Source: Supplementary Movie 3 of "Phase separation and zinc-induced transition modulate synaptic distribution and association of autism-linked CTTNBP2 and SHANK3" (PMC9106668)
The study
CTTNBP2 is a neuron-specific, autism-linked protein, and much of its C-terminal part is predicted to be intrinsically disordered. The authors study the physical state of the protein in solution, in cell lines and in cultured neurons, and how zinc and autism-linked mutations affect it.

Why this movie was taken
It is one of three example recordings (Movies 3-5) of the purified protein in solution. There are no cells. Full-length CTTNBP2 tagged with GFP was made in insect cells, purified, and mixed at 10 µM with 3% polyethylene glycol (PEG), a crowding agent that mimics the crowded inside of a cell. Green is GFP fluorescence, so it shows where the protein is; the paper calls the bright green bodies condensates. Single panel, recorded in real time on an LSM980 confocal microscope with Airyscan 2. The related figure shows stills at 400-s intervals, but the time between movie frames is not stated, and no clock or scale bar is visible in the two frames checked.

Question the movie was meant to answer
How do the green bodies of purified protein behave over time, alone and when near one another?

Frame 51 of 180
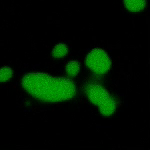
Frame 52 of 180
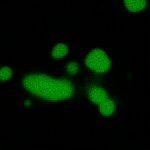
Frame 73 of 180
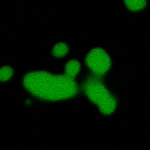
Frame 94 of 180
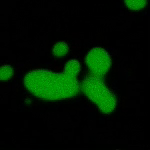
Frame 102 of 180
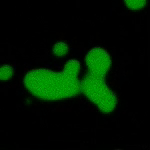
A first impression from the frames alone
The bridges may be arches: thicker at one depth and filling towards the other until the difference disappears. Frames: at the jumps at 52 and 103, the tiny far-side body brightens and the isolated pear widens, while the large bodies' bridges thin or dim; the elongated condensate also loses about a sixth of its area at 52. At 142 and 173 the tiny body and pear respond the same way, but the bridges barely change. Established: a poorly wetting drop resting on a surface is widest above its base, so neighbouring drops first meet above the surface. Inference: if the tiny body sits on the glass, the jumps sample a lower plane. The large bodies would then join above the glass, with the bridge underside filling later and closing by about frame 142. That would make the focus jumps a crude two-level depth measurement and suggest a contact angle above 90 degrees. The depth direction is not given, so the picture could be inverted.

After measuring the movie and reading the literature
Fusing protein drops first join above the focus
When the microscope focus jumps, the joins between fusing protein drops briefly look thinner, and this fades later; some isolated drops do much the same, so it mostly shows where the optical slice cuts each rounded drop, not a proven arch-shaped join.

The deciding test, depth stacks with the glass surface marked, does not exist here. What follows therefore concerns shape in one moving slice, not contact angle.

The first reader noticed that joins between fusing CTTNBP2 droplets thin when the focus jumps, and that this stops late in the movie. That is confirmed. Both joins (2 of 2) dim at frames 52, 86 and 103 by 9 to 26 grey levels against a null spread of 2.4. At 142 and 173 they hardly change, although the isolated pear still widens as before. The pear does not move sideways.

The simplest reading is geometric. Rounded bodies first touch near their widest levels, so a slice away from that level shows a thinner join and smaller bodies. The bodies do shrink: the elongated one loses 14% of its area at 52. Its free outer edge, away from any join, retracts by 0.78, 0.74, 0.32 and 0.11 pixels at 86, 103, 142 and 173, fading on the same schedule as the joins. Of seven unbridged bodies followed, in probably two recordings, four first narrowed at jumps, and all four later narrowed less or widened. Fading therefore does not require a bridge underside to fill.

Several measurements go the other way. The other three unbridged bodies never clearly narrowed. Movie 5's large isolated droplet keeps nearly the same edge retraction through three jumps and weakens only later, so its falling percentages partly reflect growth. Around the central body, the free edge already widens at 86 and 103 while the join still thins, and from 103 to 142 the neck fades more than the elongated body. Some real closing of the neck at one depth is therefore likely. Brightness cannot show it after frame 141, because the neck is then as bright as the interior.

A contact angle above 90° is not supported. The focus direction is inferred, bodies arrive from another depth, and the paper's 3D droplets are domes with a broad flat side, though these renders are blurred.

Movies 4 and 5 repeat the join thinning at frame 185, but probably come from one recording.

A practical caution remains. A quarter to nearly half of the bridge growth in two stretches is undone at the next jump, so focal drift makes fusion look faster there. Fig. 1j uses this movie without mentioning it. Fusion itself stands, since later growth is kept.

Nearest known work already describes bridges forming away from a poorly wetted surface (PMC10673007); only this example is new.

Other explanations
A. Arches over glass with contact angle above 90°, underside filling by about 142: about 20% as stated. For: points 3 and 4 above, and 103-141 growth is nearly all kept at the next jump. Against: the free arc and unbridged bodies also fade; 3D renders (400 nM in Fig. 1f; Fig. 2h, Movie 7) show domes with a broad flat side, though blur and stack truncation limit these. A weaker form, a neck thicker at one depth that later evens out, is likely and needs no contact angle.
B. Brightness ceiling: contributes at 142 and 173 (143 against 144), but width was also followed. About 10% as sole cause.
C. Smaller later focus steps: tiny-body steps shrink, pear steps do not. At most a contributor.
D. Sideways shift or codec artefact: pear shift at most 0.21 px, opposite signs in neighbouring bodies. Under 3%.
E. Inverted depth (about 15%, a separate question of direction): the main account survives, A does not.

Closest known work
Nearest: PMC10673007 (opened), review of confined drop coalescence: above 90° drops meet at their equators and the bridge forms away from the surface, then grows towards it. Same mechanism as proposed; general liquids rather than condensates. Left as new: only that a focus jump reveals a depth-dependent join in CTTNBP2 droplets.
PMC11919390 (opened in passages): Ddx4N condensate contact angles above or below 90° on glass by variant, glass located by reflection; small drops distorted by blur. Same shapes, not joins.
PMC10586374 (opened in passages): Laf1 condensates wet bare glass at about 30° and keep spreading; pinning biases sessile fusion measurements. Different protein.
PMC11145189 (not opened, abstract only): condensate adhesion to glass.
PMC9106668 (source, opened): fusion without depth.

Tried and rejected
Sideways jump: pear shift at most 0.21 px. Tiny-body tracking by maximum pixel gave false flicker, and a first crop was misplaced; replaced by a fixed box. Frame 45 as a focus jump: tiny body and background hardly change, so mainly bodies arriving or sharpening. My own first use of percentage loss in the Movie 5 big droplet as the strongest test: weakened by edge measurement. A rod-tip measurement failed to run. Contact angle and frame interval were not derived.

